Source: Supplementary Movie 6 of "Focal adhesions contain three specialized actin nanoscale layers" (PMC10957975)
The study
The authors use human osteosarcoma (U2OS) cells to ask what two isoforms of tropomyosin, a protein that binds along actin filaments, do in focal adhesions, the protein assemblies that link a cell to the extracellular matrix. They knock out each isoform with CRISPR/Cas9 and compare adhesions, cell shape and migration.

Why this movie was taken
It is one of three matching movies (wild-type, Tpm1 knockout, Tpm3 knockout) of adhesions in living cells. This one shows a Tpm3 knockout cell, which lacks the isoforms Tpm3.1 and Tpm3.2, on a fibronectin-coated imaging dish. Both panels show the same field in greyscale: left, LifeAct-TagGFP2, which labels actin filaments; right, miRFP670-paxillin, which labels focal adhesions. Imaging is by ring-TIRF microscopy, which shows only what lies close to the dish surface. Frames are 30 s apart; the printed clock runs from 0.0 to 60.0 min. Scale bar 10 µm.

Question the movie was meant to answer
In a cell without Tpm3, how do focal adhesions behave over time: where are they, when do they appear and disappear, and how long do they last?

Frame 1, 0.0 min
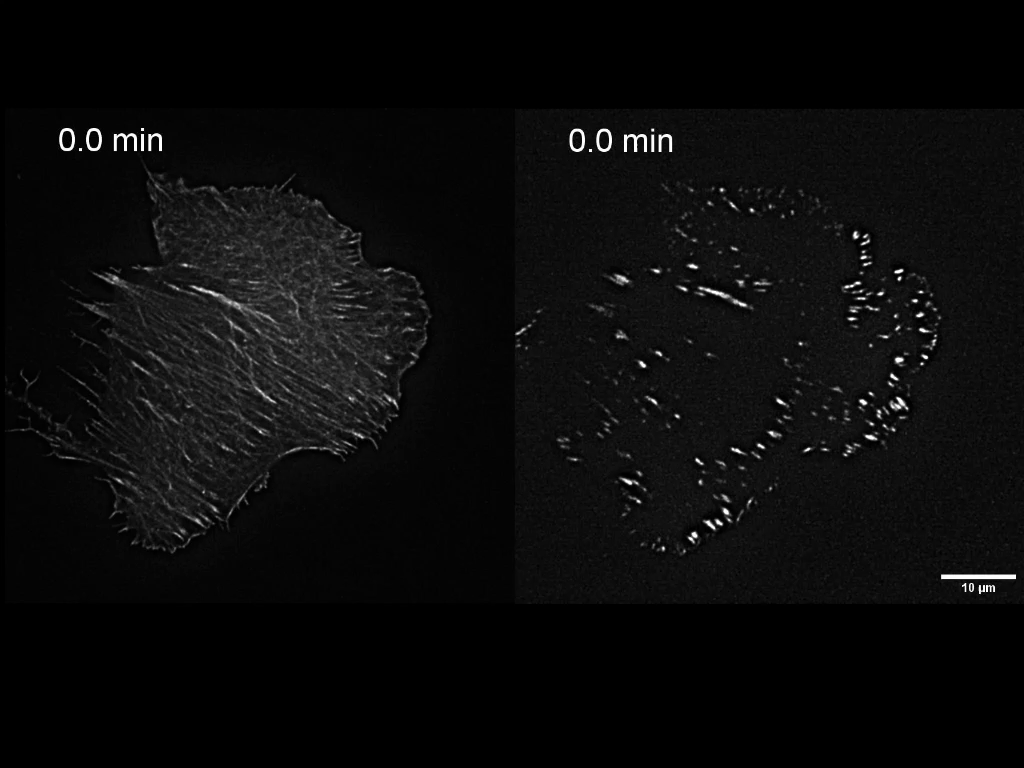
A U2OS cell grips fibronectin through integrins, which focal adhesions couple to actin. Paxillin is an adaptor that joins early, so it marks both young and mature adhesions. Normally, small adhesions form beneath a protruding lamellipodium, where branched actin pushes the membrane out. Most soon dissolve, while some enlarge and elongate as myosin II pulls on their actin bundles, and are later taken apart. Tropomyosins help decide which filaments myosin and other actin-binding proteins can engage. This cell lacks Tpm3.1 and Tpm3.2, so the movie tests how adhesions form, persist and disassemble without them.

At the start, the cell is well spread and still builds both structures. Parallel stress fibers cross the body obliquely, and elongated paxillin plaques lie along them, including an unusually long one beneath the thick bundle at the base of the upper lobe. That lobe has a fine actin mesh and mostly dot-like peripheral adhesions, as expected of young contacts. Larger adhesions crowd the rounded lobe beside it and the margin below. On the opposite side, thin, branched actin strands extend beyond the body, probably retraction fibers left by a withdrawing rear. One frame cannot establish direction of movement or adhesion lifetime, nor can it show what Tpm3 loss changed without the wild-type movie.

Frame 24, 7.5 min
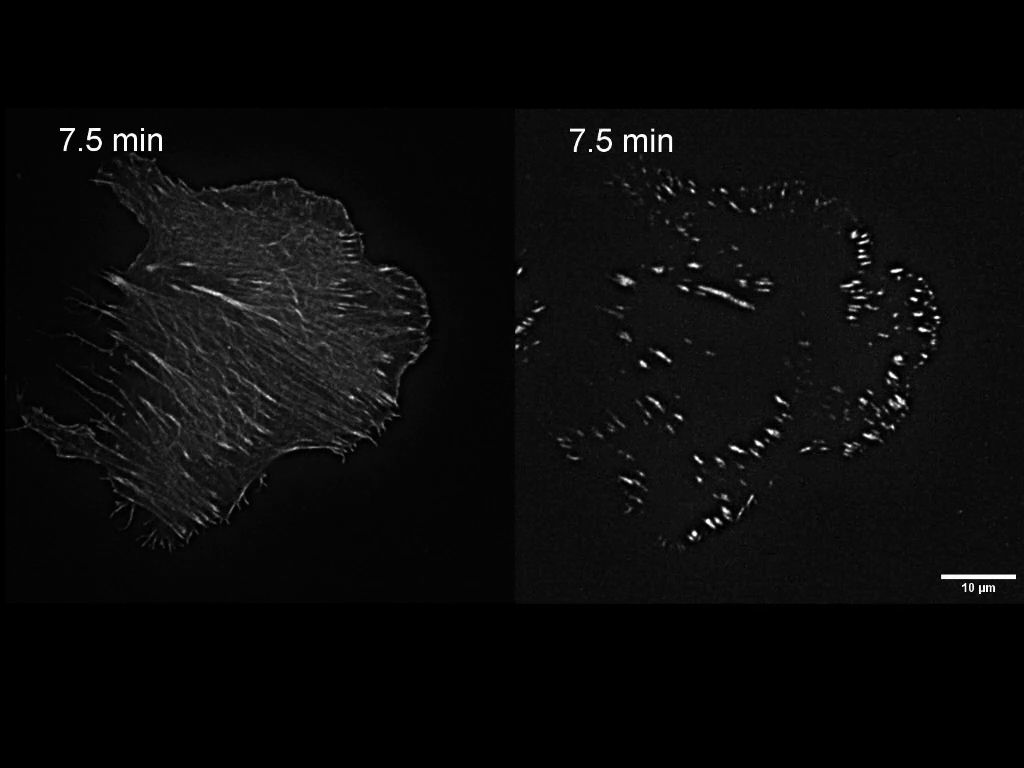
The cell is extending a new protrusion from the outer corner of its upper lobe, probably through renewed branched actin assembly. A small rounded flap appears there by 1 min, and the corner then advances about 7 µm while the side below it becomes concave. Paxillin spots accumulate beneath the new extension, and some just behind its tip become larger and oblique, consistent with young contacts maturing as actin bundles pull on them.

Other contacts last longer. The long plaque beneath the thick bundle and the row at the notch between the lobes persist throughout, so their lifetimes exceed 7.5 min. Meanwhile, the lower lobe withdraws slightly, leaving actin spikes as small paxillin spots at its tip fade. Adhesion turnover is therefore local, with assembly and loss occurring in different regions.

The lowest branched strands have filled into a narrow sheet, so my earlier reading of them all as retraction fibers was too simple: at least some support regrowth.

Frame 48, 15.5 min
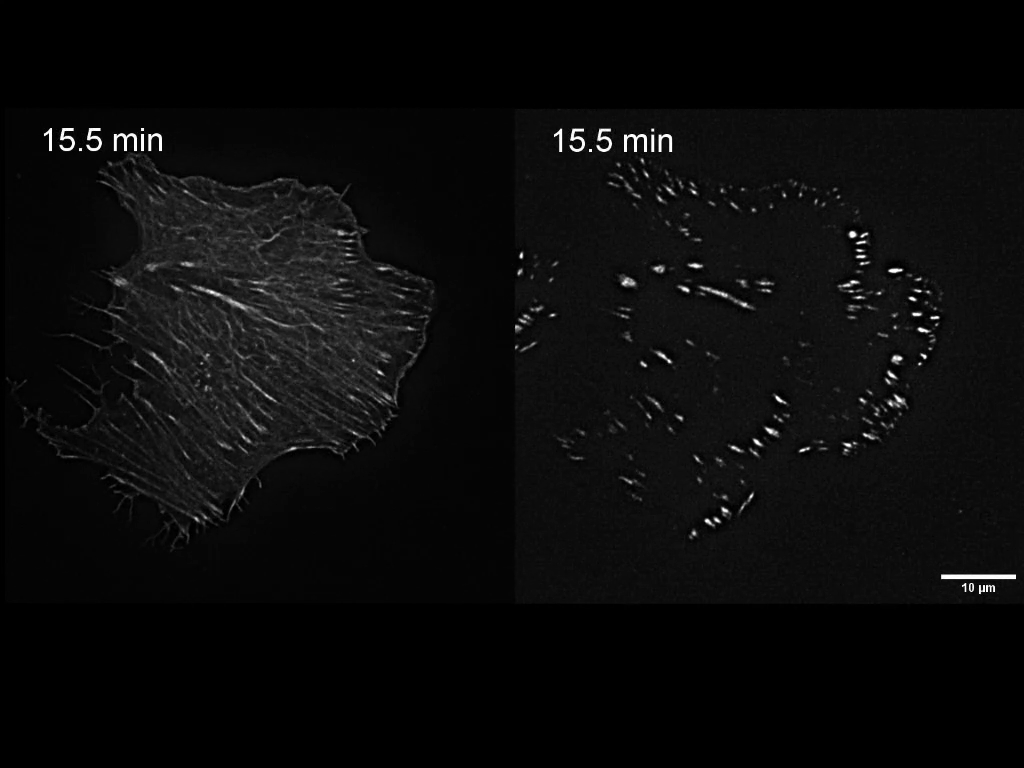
The cell has shifted from extending its upper corner to consolidating it: the tip stalls while paxillin contacts behind it become stronger and more elongated, so protrusion has slowed without losing its anchorage. In the rounded lobe, small contacts near the edge fade as more inner ones persist and lengthen along the actin bundles, consistent with selective maturation under tension. The long plaque and the notch row persist, now for more than 15.5 min.

Between them, the body's bundles lose some of their parallel order after about 14 min, and wavy ones appear below the long plaque, suggesting local slack or filament rearrangement.

The ragged side withdraws. The sheet between its actin strands fills further until about 11 min, then its margin pulls back into a concave gap, so that regrowth was brief. Paxillin also dims in the lower lobe.

Beyond that side, paxillin contacts without matching LifeAct increase in number and spread toward this cell; they probably belong to a poorly LifeAct-labelled neighbour and should not be counted here. A cluster of actin dots appears centrally by about 15 min without matching bright paxillin, perhaps endocytic or vesicle-associated actin rather than adhesions.

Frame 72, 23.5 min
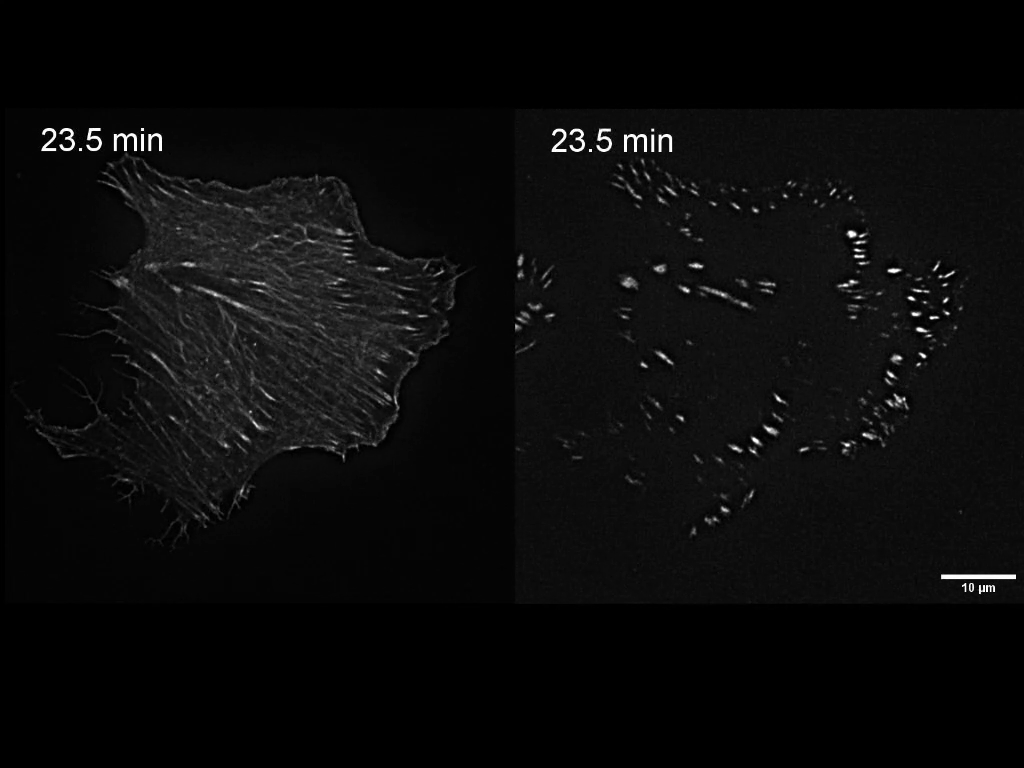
The rounded lobe has taken over as the main site of protrusion and advances by building new contacts ahead of established ones. Its outer corner pushes out about 3 µm from 17 min, with short actin spikes and a narrow rim suggesting both bundled and branched assembly. Faint paxillin dots appear beneath the new edge, and by 21-22 min several are bright and elongated, so visible growth takes only minutes. Older plaques behind them stay nearly fixed, probably anchoring the lobe while the membrane moves past. Advance is local: the flank below becomes concave, while the lower corner's spikes give way to a smoother rim.

The notch row now exceeds 23.5 min. The long plaque does too, but it looks dimmer and more beaded, which may be early disassembly or reduced tension, or partly bleaching. Paxillin keeps fading in the lower lobe and its thin side extension, although actin strands remain there. The cluster of central actin dots is mostly gone by 17 min, but single dots reappear from about 21 min, so this is a transient, recurring and probably non-adhesive structure.

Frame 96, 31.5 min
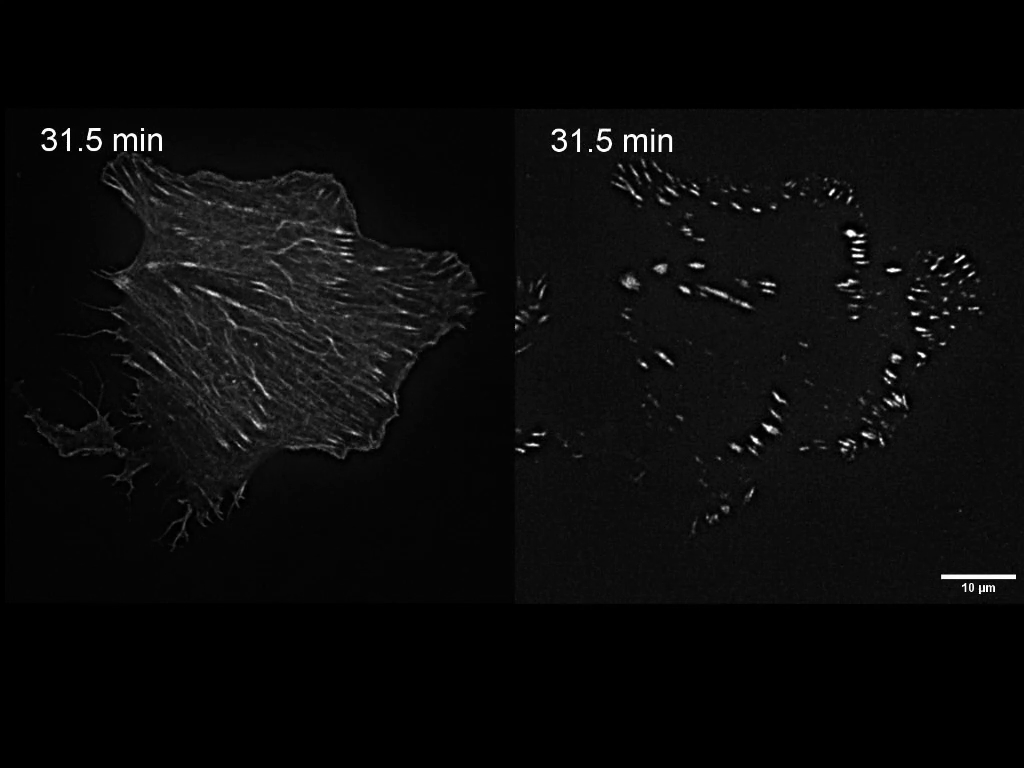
The rounded lobe keeps advancing while the cell's interior bundles bend further out of line. Its outer corner gains about 3 µm, and new paxillin contacts form beneath it and elongate obliquely. Behind them, several small contacts from earlier edges shrink or vanish, but most of the large plaques stay in place and nearly as bright. The lobe therefore adds short-lived and young contacts in front of a lasting set of anchors, and the notch row now exceeds 31.5 min.

In the body, wavy bundles like those seen since about 15 min become thicker and more sharply kinked from about 26 min, including a hooked one beyond the long plaque. This suggests slack from weaker myosin pulling or a broken connection, though filaments rearranging near the membrane could look similar. Adhesions in the lower row persist nearby, so bending of the bundles has not dissolved them. Actin dots without bright paxillin recur among these bundles.

The lower lobe loses stress fibers and more paxillin, perhaps partly by lifting off the dish, while its side extension spreads again into a small sheet on a thin connection. The long plaque has not declined further, which weakens my suggestion of early disassembly.

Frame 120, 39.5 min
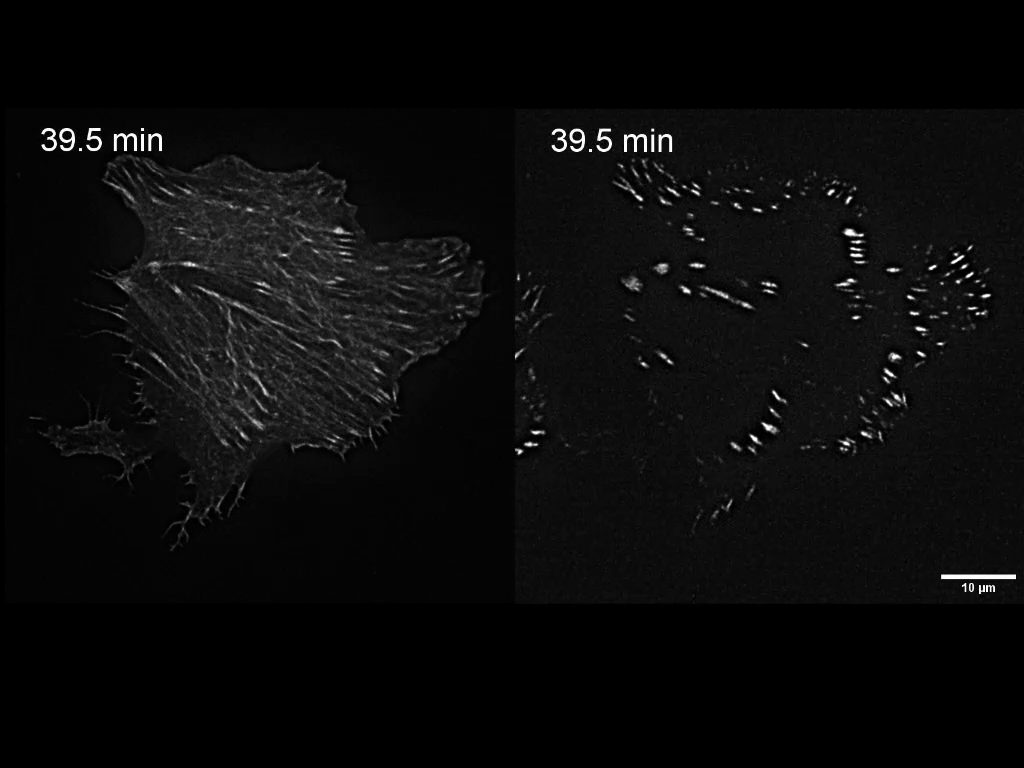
The cell is reorganising its internal bundles while the adhesions at their ends hold. Curved bundles beside the notch row shorten or fragment, and the hooked one in the mid-body is mostly gone by about 37 min. Meanwhile a long, nearly straight bundle strengthens beyond the long plaque, probably by realignment or merging of slack filaments and some recovery of tension; branches below it stay kinked. The loss of tension I proposed therefore looks local and partly reversible. The notch row and long plaque now exceed 39.5 min.

Protrusion spreads to the upper lobe, whose outer margin bulges about 3 µm as a thin sheet, and faint paxillin dots appear beneath it, ahead of the established row. The rounded lobe advances less at its tip, only about 1 µm, and its upper corner widens as contacts near the edge brighten and lengthen. The lower corner instead trades its smooth rim for spikes from about 35-37 min, suggesting withdrawal around still-attached contacts.

The lower lobe narrows, and its side sheet no longer shows a clear connection to the body, though a link above the TIRF field could remain.

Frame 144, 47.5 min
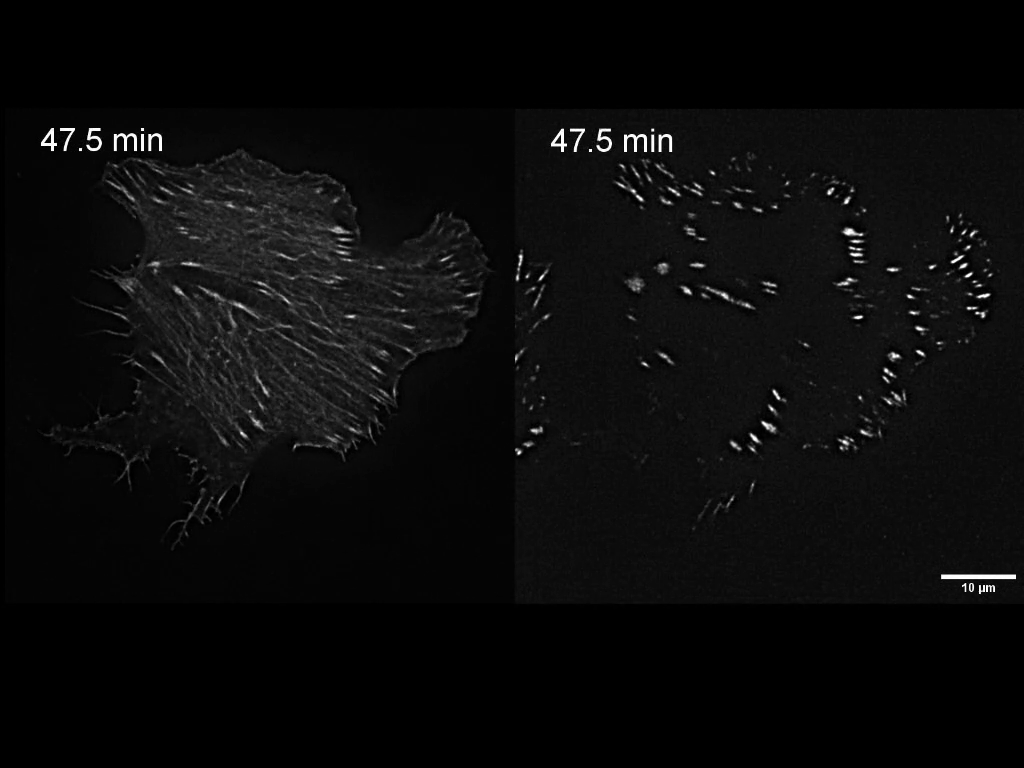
The rounded lobe is turning its protrusion toward the upper lobe while its outer tip stalls. Its upper corner bulges out as a ruffling sheet from about 40.5 min; short actin spikes appear on that moving edge around 42-43.5 min, and membrane then fills in around them. The corner gains roughly 4 µm in all, suggesting that branched assembly leads and bundled filaments follow. New paxillin dots appear beneath this edge, and several are elongated by 47.5 min. Behind it, the flank facing the notch retracts, deepening the concavity, and contacts in the lobe's middle become sparser and weaker.

In the body, the long straight bundle breaks up by about 45 min, leaving a bright stub near the long plaque, yet the bundles around it lie straighter and more parallel than in the preceding quarter-hour. The realignment therefore outlasts that one bundle, which may have snapped or been remodelled. The plaque and notch row persist, now beyond 47.5 min, as does the lower row: these anchors outlast rearrangement of the actin attached to them.

A faint sheet again joins the side extension to the body with little paxillin, supporting my suggestion of a hidden link, though regrowth is also possible.

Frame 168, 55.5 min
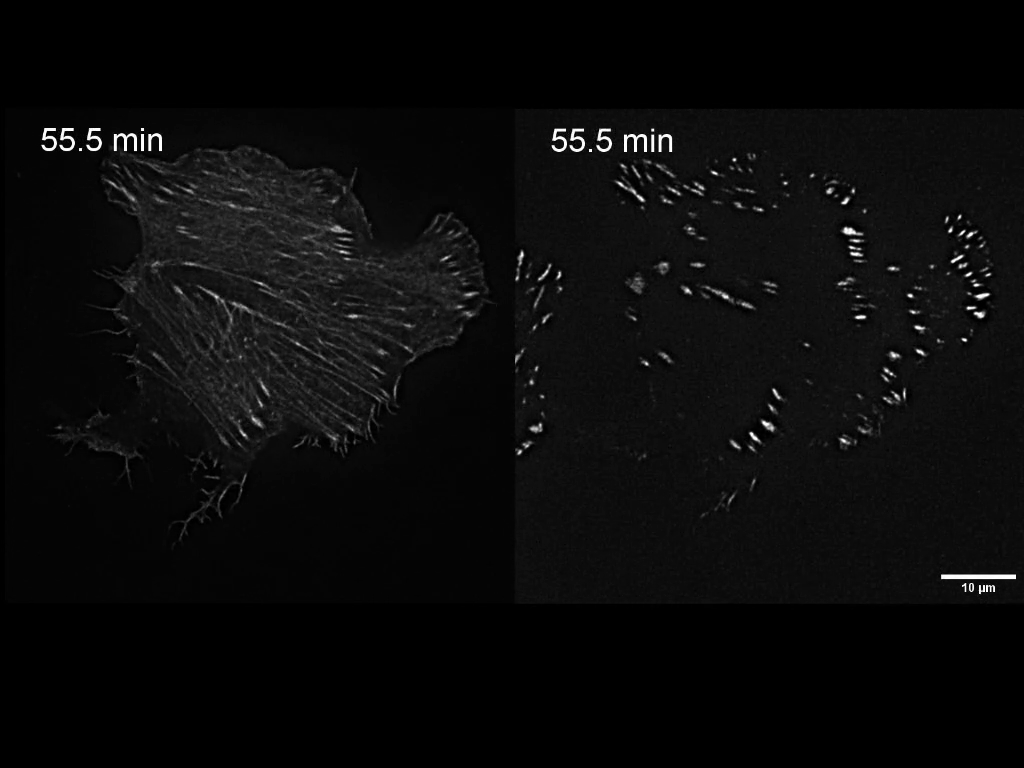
The cell is maturing contacts at two leading edges while its trailing side withdraws. Along the upper lobe, several of the faint paxillin dots that lay ahead of the established row grow brighter and some elongate obliquely, while others stay dot-like, so young contacts there also survive and some probably come under tension. The rounded lobe barely advances, but contacts in its upper corner enlarge as inner ones stay weak, consistent with consolidation after protrusion. Its notch-facing flank retracts further.

The lower margin pulls back around short actin spikes, and the lower lobe narrows as its paxillin thins. The side extension again loses its visible sheet to the body; a raised link or true severing would look alike.

In the body, a straight bundle again runs unbroken outward from the long plaque, so the lost stretch has been rejoined or replaced, while branches beneath the plaque remain kinked and forked. The plaque and notch row persist beyond 55.5 min, nearly the whole recording, so this Tpm3-deficient cell can sustain long-lived adhesions alongside short-lived peripheral ones. Whether their lifetimes are altered requires the wild-type comparison.

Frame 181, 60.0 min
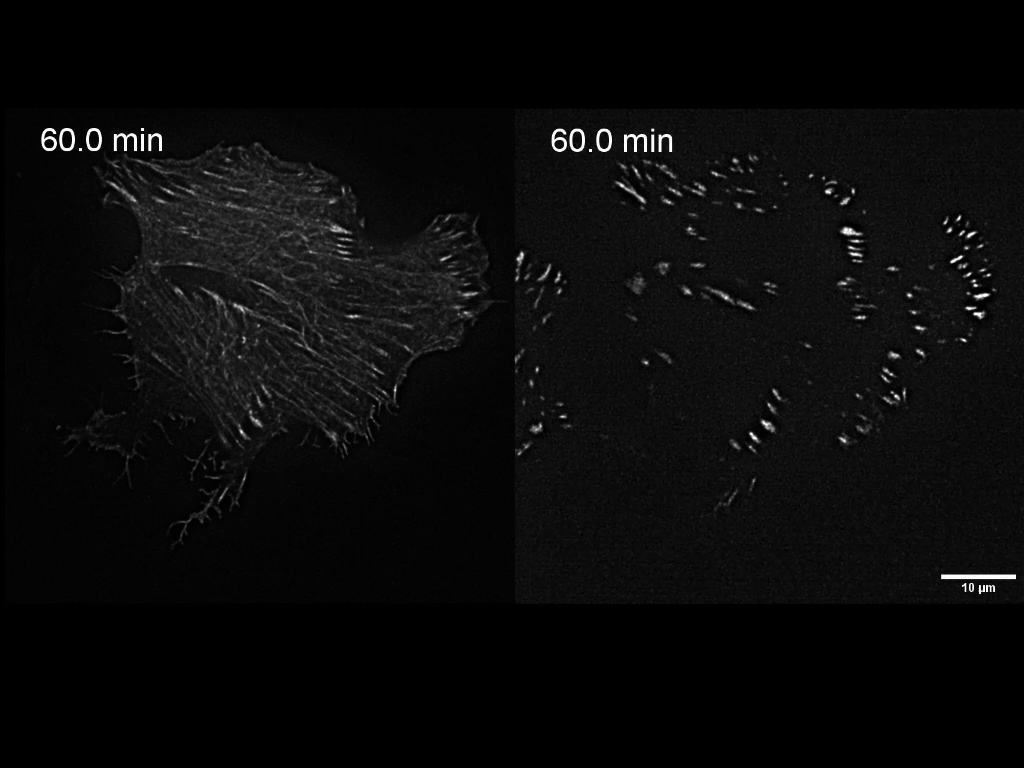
The cell ends the hour rearranging internal actin faster than the adhesions anchoring it. The straighter bundles running outward from the long plaque kink and separate from about 57 min, so the order regained in mid-recording is lost again; local slack or filament reorganisation could explain this. The plaque and notch row remain to the end, giving lifetimes of at least 60 min, since neither their assembly nor their loss was captured.

The edges now behave differently from place to place. The lower margin and lower lobe keep withdrawing, and the thin sheet on the upper lobe's notch-facing corner shrinks back by about 57 min, exposing a spike that later shortens. The rounded lobe holds its ground: its upper corner turns angular around its contacts by about 59 min, then pushes a thin flap outward about 1 µm over them, so it remains protrusive. Contacts there and along the upper lobe survive, while the lower lobe's remain sparse and faint.

Bright actin dots are again prominent mid-body without matching paxillin, supporting a recurrent, non-adhesive structure, possibly endocytic. Whether Tpm3 loss altered these adhesion lifetimes still requires the wild-type movie and more cells.

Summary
The cell changes shape by building new adhesions under advancing edges, strengthening some through links to contractile actin, and losing others where it withdraws. From 0 to 7.5 min the upper lobe extends a corner, and by 15.5 min paxillin contacts there have enlarged and elongated. From 17 to 31.5 min the rounded lobe protrudes outward, adding contacts in front of large plaques that mostly stay. From 31.5 to 47.5 min the upper lobe's margin bulges, and the rounded lobe then turns its growth toward it. Meanwhile the opposite side and lower lobe lose most of their paxillin and stress fibers, leaving actin spikes and a thin side extension, so the cell becomes polarised away from that corner.

Interior bundles become wavy by about 15 min and sharply kinked from about 26 min, straighten around 38-50 min, and slacken again from about 57 min, suggesting local tension changes. The long plaque and notch row nevertheless persist throughout, creeping only about 1 µm inward. Actin thus reorganises faster than the adhesions that anchor it.

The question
The movie answers partly. In this Tpm3-deficient cell, adhesions concentrate beneath protruding edges, at the notch between lobes, along the lower row and at the long interior plaque. New contacts appear and elongate within minutes (17-22 and 42-47.5 min). Of about 160 contacts traced from the start, roughly a quarter last the full hour, including the long plaque, notch row, lower row and several large plaques the rounded lobe left behind; these dim slowly but mostly survive. Lower-lobe adhesions are largely lost between 0 and 31.5 min. Among contacts seen both to appear and to disappear, the median life is only about 5-6 min, so short- and long-lived adhesions coexist.

In the matched wild-type movie, traced the same way, fewer than a tenth of the starting contacts last the hour; in the Tpm1 knockout movie about a third do. This fits slower turnover without Tpm3, but it is one cell each, the wild-type cell changes shape more, and the Tpm1 knockout cell is similar, so it cannot show a Tpm3-specific effect. Dimming may also include bleaching or lift from the dish.

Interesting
First, interior bundles kink and fragment while adhesions at their ends persist. When ROCK is inhibited, paxillin leaves adhesions with a time constant near 16 min (PMC3767655), so plaques that last more than 30 min beside kinked bundles probably still bear load, perhaps through other filaments. I am fairly confident of the persistence, less of the slack. Laser cutting, a vinculin tension sensor and labelled myosin II would test it.

Second, an elongated paxillin plaque near the inner end of the withdrawing side becomes rounder by 15.5 min and a faint, patchy cluster by 47.5-60 min without disappearing, and a neighbouring plaque later turns patchy too. They may be losing directional tension or changing composition; the shape change is clear, the cause a guess. Co-imaging zyxin, tensin and α5 integrin, with myosin inhibition, could separate these.

Third, central actin dots with at most weak paxillin cluster around 15-16.5 min, recur in small numbers from about 21 to 32 min, and are prominent again near the end. They could be endocytic or vesicle-associated actin, or early podosome-like structures; confidence is low. The matched wild-type cell also has central actin dots without paxillin, so such dots do not require Tpm3 loss. Clathrin, dynamin, Arp2/3 and cortactin markers would distinguish the possibilities.

